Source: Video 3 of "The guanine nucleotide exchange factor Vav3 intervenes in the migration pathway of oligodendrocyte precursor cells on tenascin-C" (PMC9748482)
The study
The authors culture oligospheres, free-floating clusters of oligodendrocyte precursor cells (OPCs) derived from embryonic mouse cortex, and film them by time-lapse microscopy after plating on different coatings. They compare wild-type cells with cells lacking Vav3, a guanine nucleotide exchange factor for Rho-family GTPases, and test extracellular matrix proteins and inhibitors of Rho GTPase signalling.

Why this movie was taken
It is an example of the control coating, poly-D-lysine (PDL), with wild-type cells; the label in the frames reads "Vav3+/+ on PDL". It is a single greyscale view of one plated oligosphere, with no fluorescent marker described and no inhibitor mentioned in the label. The methods state one image every 8 min for 24 h at 37°C on a Zeiss Axiovert 200 M. The file has 129 frames, fewer than that would give, so the exact time span and frame interval of this file are unsure. No clock or scale bar is visible in the frames supplied.

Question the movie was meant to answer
How do the cells of a wild-type oligosphere behave over time on the control coating?

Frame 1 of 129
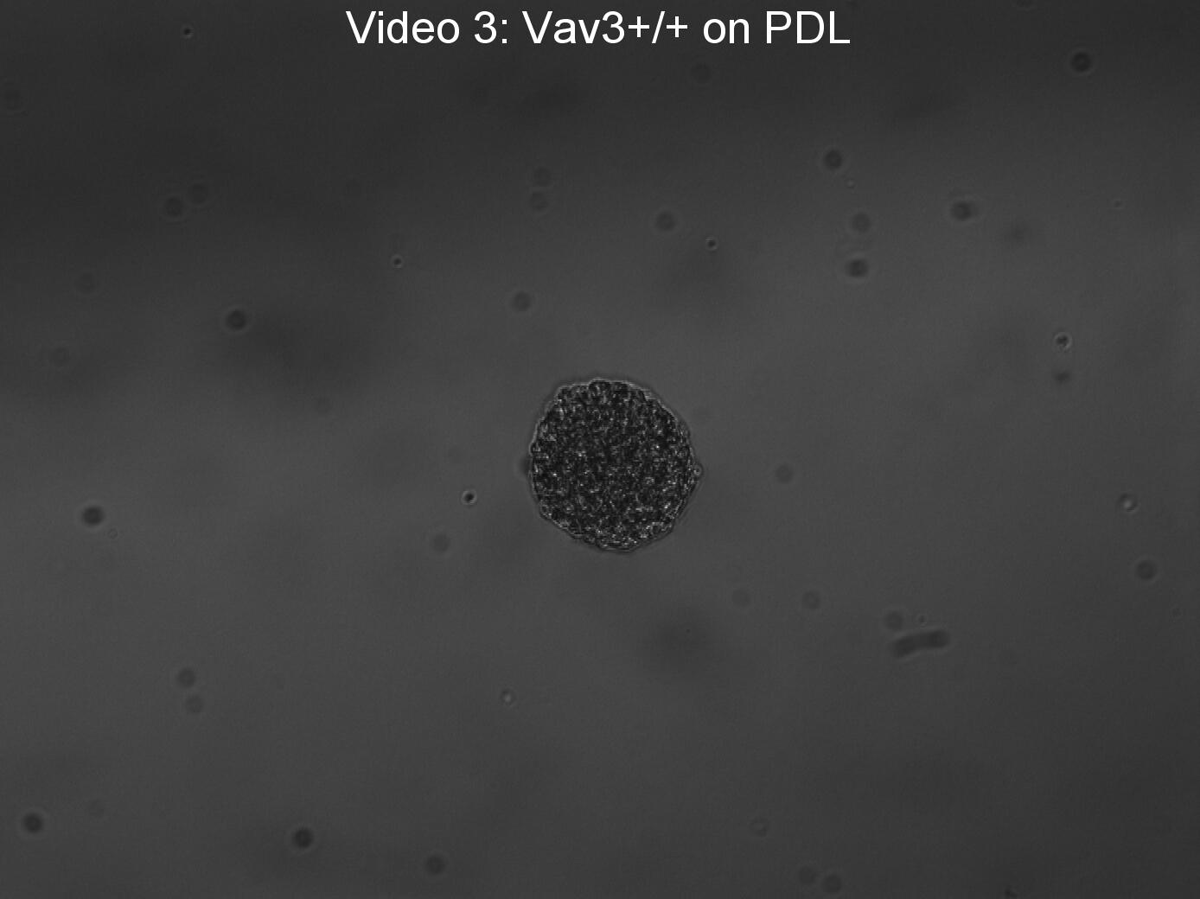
An oligosphere is a ball of oligodendrocyte precursor cells that stick to one another while they float in culture. Once it settles on a surface, a contest begins between cell-cell adhesion, which holds the ball together, and cell-substrate adhesion, which lets edge cells pull outward. OPCs are a migratory cell type: in other work they extend thin processes, grip through integrins and other receptors, and move by actin remodelling under Rac, Cdc42 and RhoA. Vav3 helps load such GTPases with GTP downstream of surface receptors, and these wild-type cells retain it. PDL is a synthetic polycation that holds the negatively charged cell surface electrostatically, without being a specific integrin ligand, so this control asks how far the cells spread and migrate without a supplied matrix protein, although they may secrete their own.

At the start the sphere is still compact and cohesive. Its cells are packed too deeply to be separated by transmitted light, and rounded surface cells give the rim a scalloped outline, with one small cell or bleb protruding on one flank. No processes or migrating cells are visible on the surrounding substrate, so outgrowth has not visibly begun; whether the sphere is already firmly attached cannot be told from one frame.

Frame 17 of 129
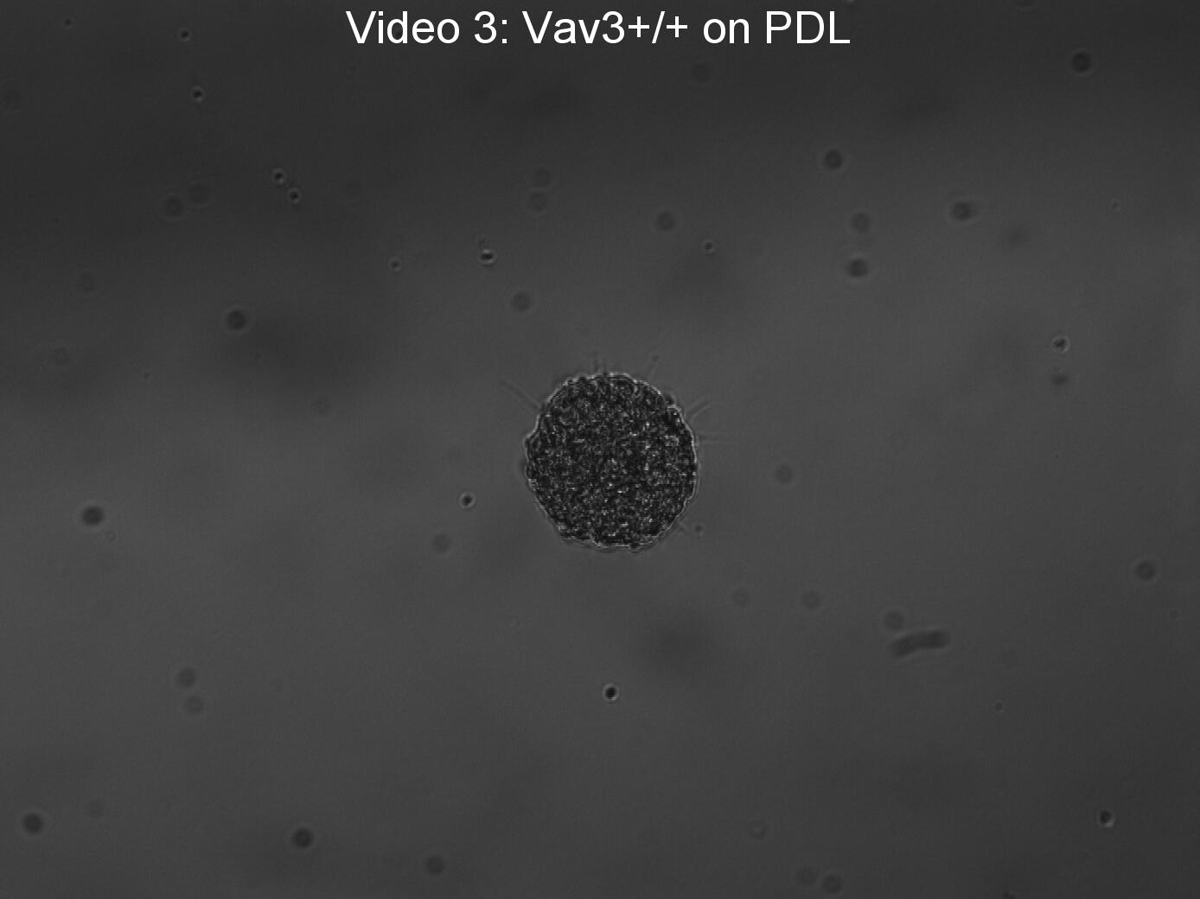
The edge OPCs have begun to probe their surroundings: thin, straight processes now radiate from several sites on the rim, the longest reaching roughly a quarter of the sphere's diameter. They appear late and not all at once, with the first clear one about two-thirds of the way through the interval and others following around the top and opposite flank. Growth this slender and directed is probably driven by actin protrusion and then supported by microtubules. Their straightness suggests that the tips have gripped the PDL, though tension cannot be seen directly.

Before this, rounded cells or blebs bulged from the rim and subsided within a few frames, so the surface was already active without releasing cells. The body of the sphere has hardly widened, and no cell body has followed a process outward. Cell-cell adhesion therefore still dominates, and this is process extension rather than migration. The delay may reflect time needed to settle, attach or deposit matrix.

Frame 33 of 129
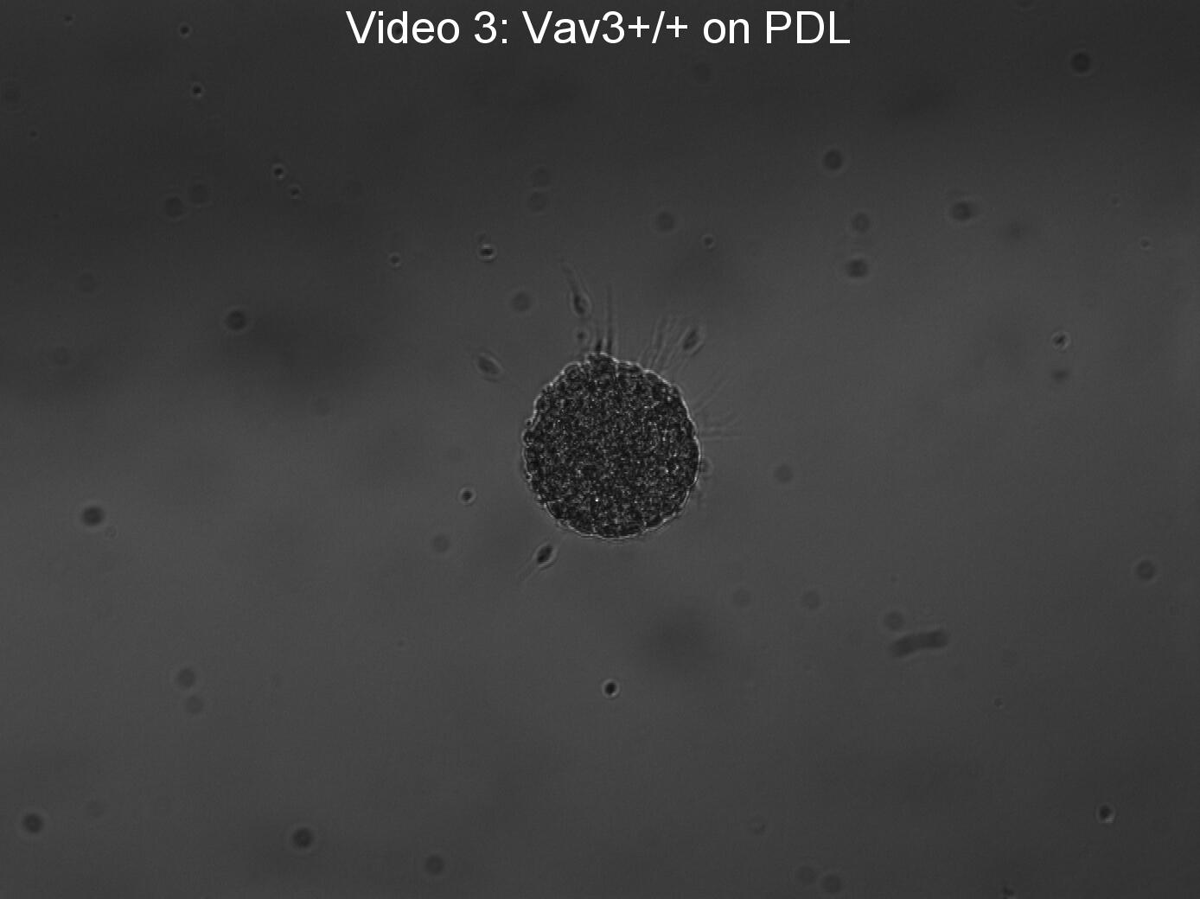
The first OPCs now leave the sphere, turning process extension into migration. Rim processes first lengthened with no cell body following. Then, around the middle of the interval, bodies began emerging behind them at the top and on one upper flank, followed by cells on the opposite upper side and at the lower rim. Four spindle-shaped cells now lie clear of the rim, at least two with a long leading process pointing away from the sphere. The sequence fits a leading process that grips PDL, after which actomyosin contraction probably pulls the body forward and breaks its contacts with neighbours, though neither force nor junctions are visible here.

These cells leave singly and roughly radially, so release is local: the sphere remains round and barely wider, with most cells still held together. New processes at the top and side suggest more cells are preparing to exit. PDL alone, perhaps supplemented by secreted matrix, thus permits detachment. The sphere has also shifted slightly toward its process-rich side, possibly from traction, though passive drift could do the same.

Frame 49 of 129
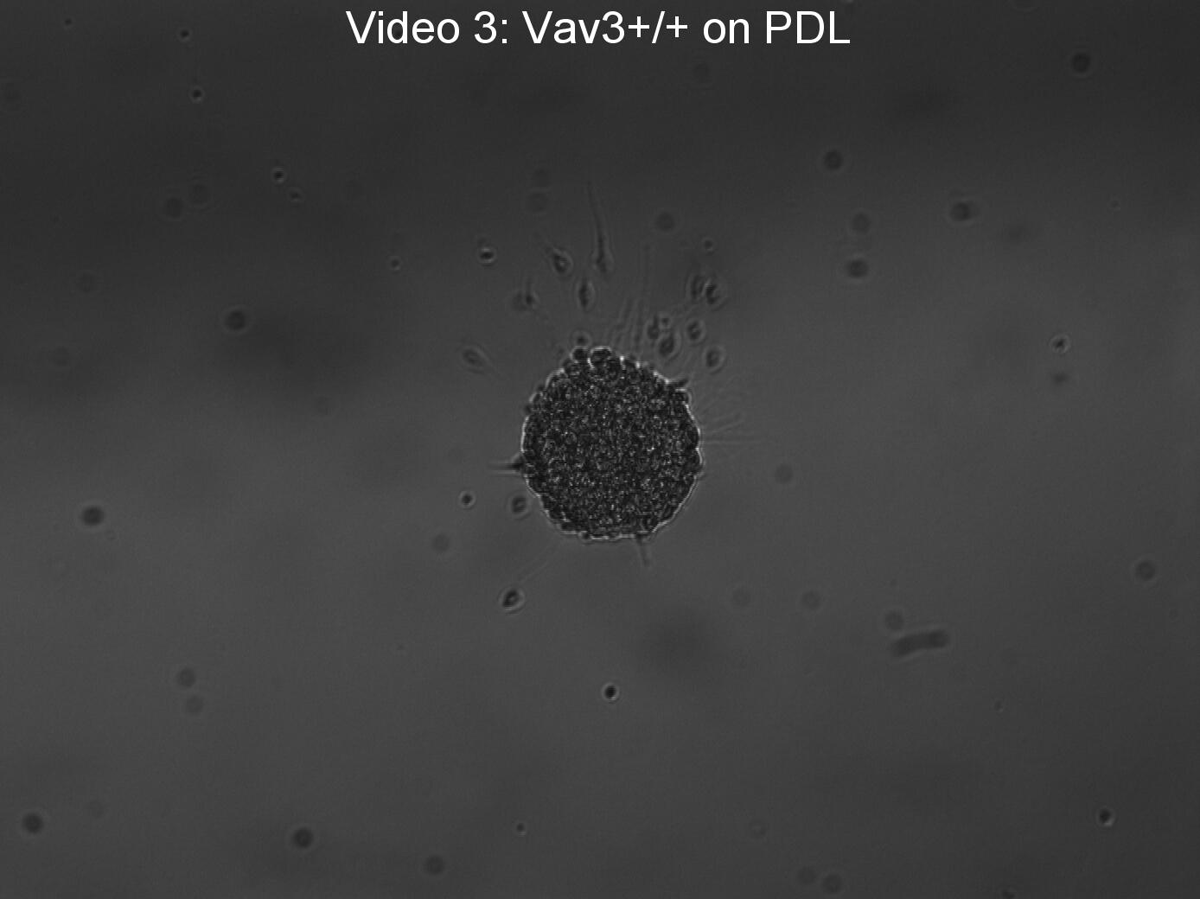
Outgrowth has moved from a few single exits to repeated release: about a dozen OPCs now lie outside the sphere, most at the top and upper flank, where several leave through the same short stretches of rim. Earlier leavers may ease the way by loosening contacts or leaving matrix on the PDL. A local difference in contact with the substrate could also explain the bias.

Migration is stop-and-go. Cells emerge as radial spindles, then slow, and several on the upper flank become shorter and rounder. The lower cell advanced quickly and then stalled, trailing a thin process toward the sphere. A top cell slowed while its outward process lengthened again, which suggests alternating process extension and body traction.

Extension does not guarantee release: the side-flank processes persist without bodies following, so my expectation of exit there is not yet borne out, and a lower-flank spike appeared and withdrew. The sphere's width is almost unchanged and most cells remain inside, so cohesion persists, although rounded cells bulging at the top may mark local loosening.

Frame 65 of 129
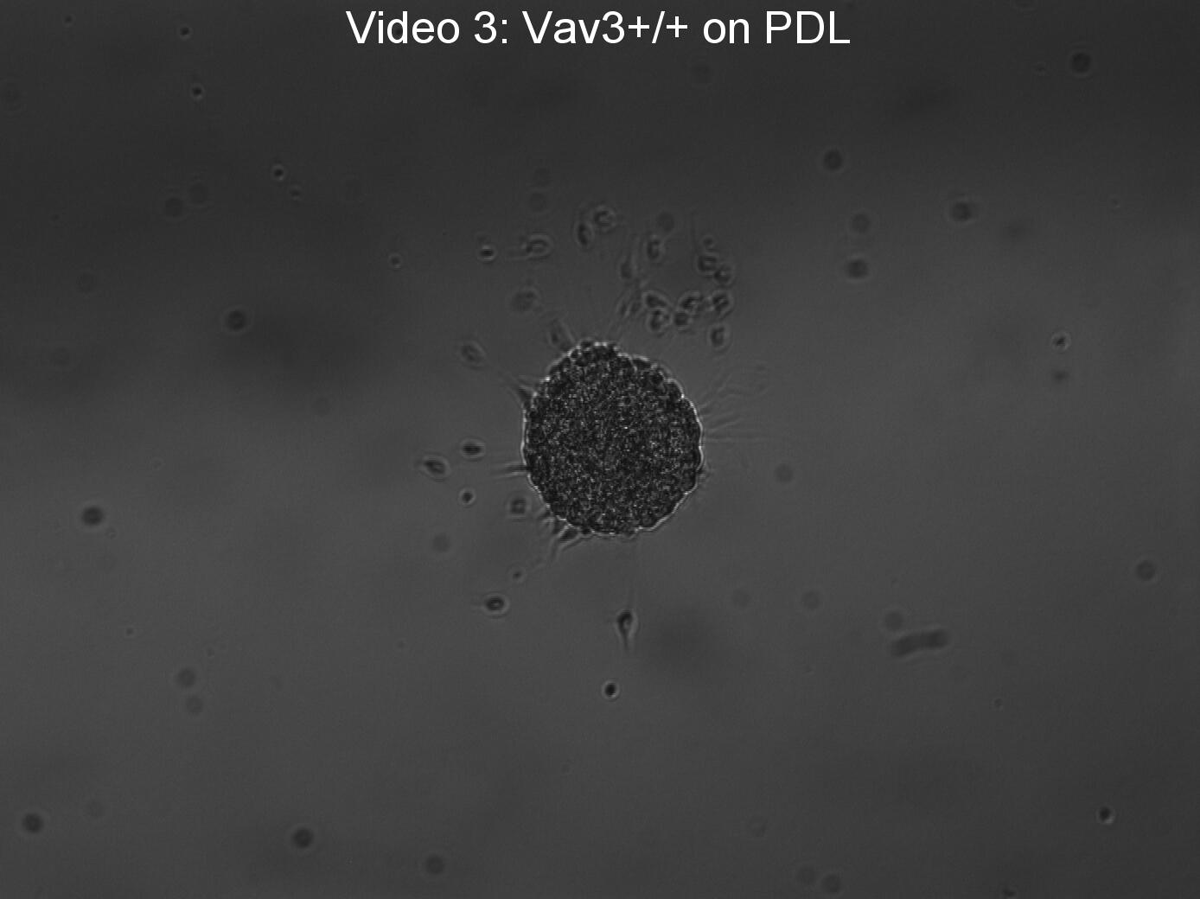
Release now extends to new parts of the rim. On the lower rim, one OPC lengthens its spike, fills it with its cell body and pulls clear within a few frames, then regrows a leading process and slows as it shortens again. On the flank opposite the persistent processes, a spike likewise precedes one exit, and a second cell follows late. This supports process-led migration, with actomyosin probably advancing the body.

About twenty OPCs are now outside. More spindles leave the top and upper flank, then shorten and gather in a loose group, perhaps held by mutual contact or by weak directional cues on PDL. Direction is no longer strictly radial: one top cell sends its process sideways and turns, while the leading top cell loses its long process and rounds up.

The side-flank processes still release no bodies, even as new spikes form at the lower flank. The core keeps its width, so cells are peeling off the edge while the sphere stays cohesive.

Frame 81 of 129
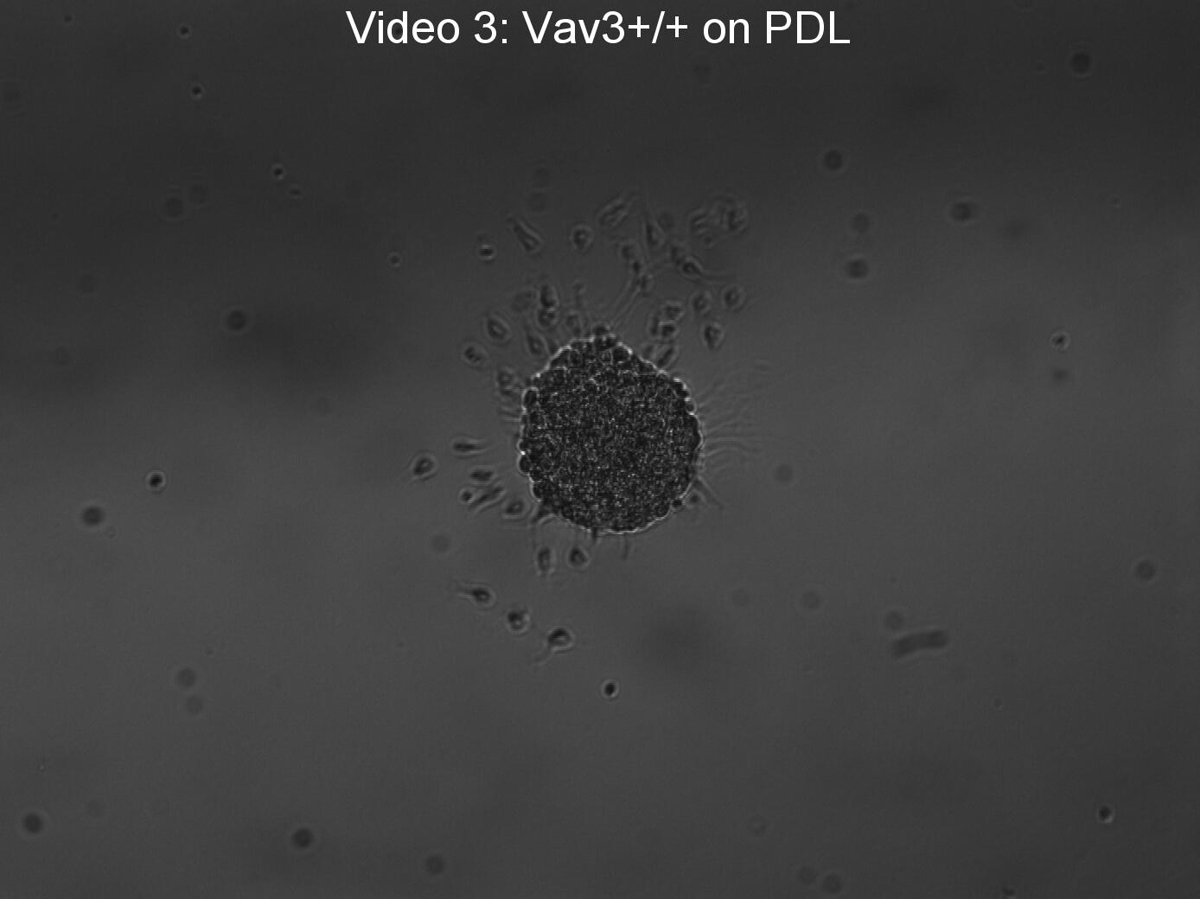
Release is accelerating and broadening: roughly 35 OPCs now lie outside, and the upper flank opposite the persistent processes, earlier a source of single exits, sends out several in quick succession. The outer front has barely advanced, however. New arrivals mostly fill the space between it and the sphere, so the cells detach readily but do not travel far on PDL, perhaps because it supplies adhesion with little directional cue.

Release can also be undone. Below the persistent side-flank processes, one OPC fills a short spike, pulls clear of the rim within a few frames, rounds up, and is then back against the sphere about five frames later. Its foothold on PDL was probably too weak to hold it against a remaining tether or renewed cell-cell adhesion, though no tether is visible. New spikes form beside it, while the long processes above still carry no bodies.

The loose upper group rearranges and opens out as some members elongate and others join from the rim, so its contacts look transient rather than firmly adhesive. The isolated lower cell stretches sideways, rounds, then moves roughly parallel to the rim, while another spindle pulls off the lower flank and slows near it. Both support repeated repolarisation. The sphere keeps its width, but its top becomes slightly peaked and more rounded cells stand out along the rim, suggesting looser cohesion where exits are frequent.

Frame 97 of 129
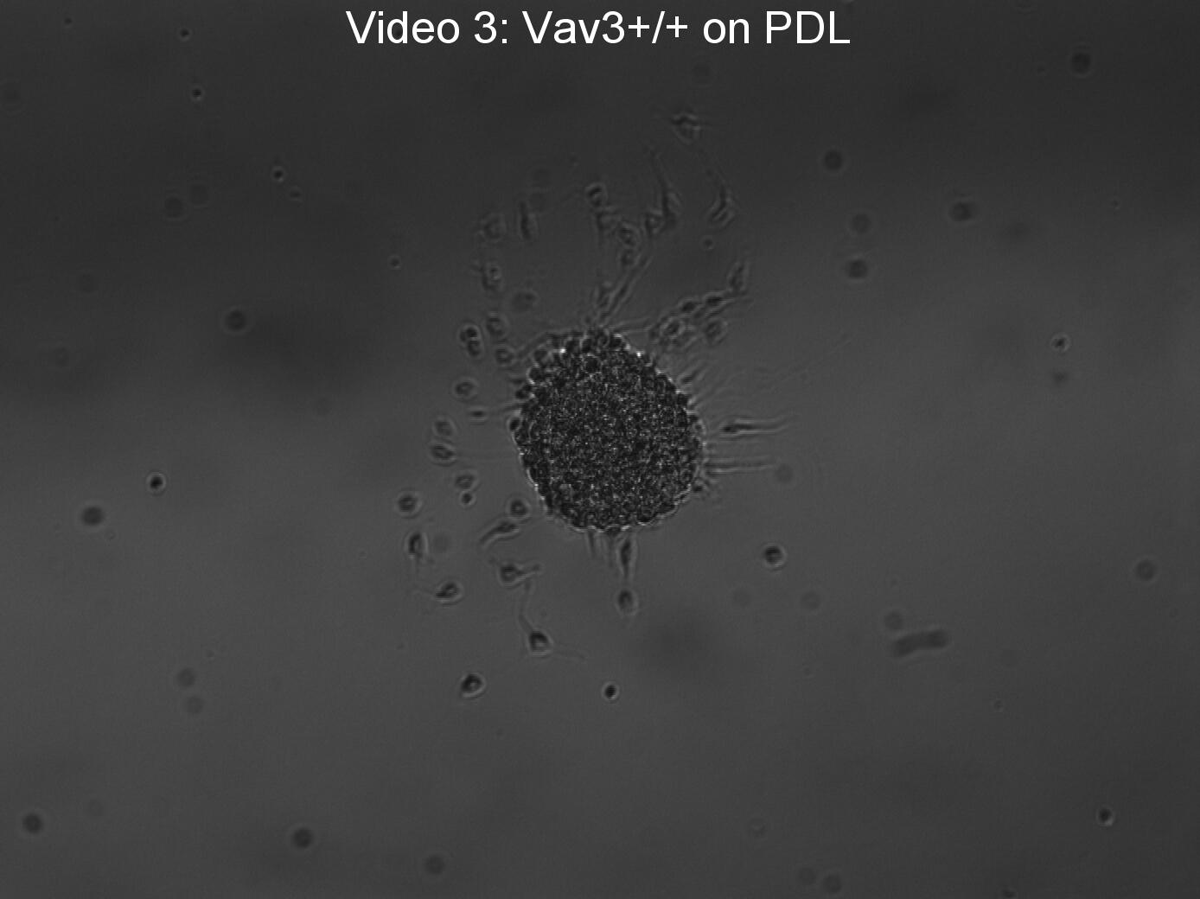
The flank that had long put out processes without releasing cells now begins to let them go. Just below the persistent processes, beside the OPC that had returned to the rim, a spike fills with a cell body, which pulls clear within about three frames, then rounds and moves outward more slowly, with a fine thread still trailing to the sphere. Later a spindle-shaped body appears among the long processes themselves, so they were a delayed stage of exit rather than a failed one, probably awaiting enough traction or weaker neighbour contacts.

The front also advances at the top, where one cell moves well beyond the loose group, so the limited reach I noted earlier was not a fixed limit of PDL. On the nearby upper flank, spindles line up in a row leading from the rim, and on the lower rim a second cell follows close behind a first. Shared tracks of deposited matrix or contact guidance could explain both. Among the outer lower cells, one sends a long process to its neighbour, keeps the process as that neighbour moves away outward, then swings it toward a third cell nearer the sphere while a new process grows from its opposite side. Processes thus probably explore and redirect cells as well as pull them.

About forty OPCs are outside. The core remains intact, but its rounded cells are more distinct, suggesting surface loosening, though focus may contribute.

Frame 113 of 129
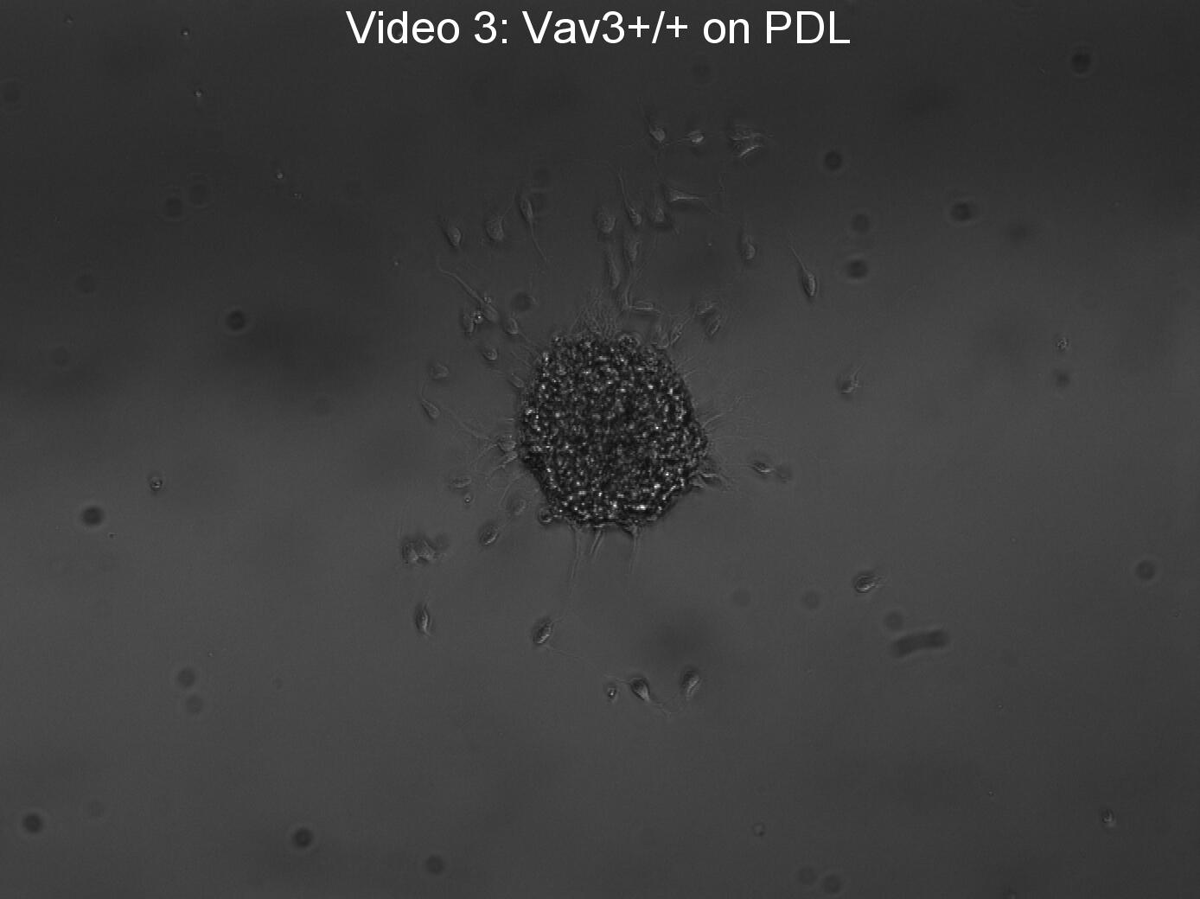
The long-stalled side flank now releases OPCs outright. The spindle among the processes slides outward and pulls free, and a few frames later a second body moves out along a separate, neighbouring process and detaches in turn. Both lie well clear of the rim, supporting the idea that these processes were delayed exits. Because each cell used its own process, these exits do not need a shared track; other processes on this flank still carry no body.

Elsewhere, migration shifts toward dispersal. The row on the upper flank breaks up, with one cell travelling far out behind a long leading process, so any shared track guides cells only briefly. At the top, several OPCs join the former lone leader, which turns back toward them, so the front barely advances. Other reversals occur: the outermost lower cell turns back toward the sphere while its neighbours move sideways and outward, and the follower at the lower rim, after lying clear of the sphere, slides back until its body merges with the rim. This fits repolarising GTPase activity without a strong outward cue, and shows that cohesion with the sphere can be regained after detachment.

An abrupt focus change makes the core speckled and reveals fine processes around the rim; it also weakens my earlier inference of surface loosening. The core remains cohesive and about the same width.

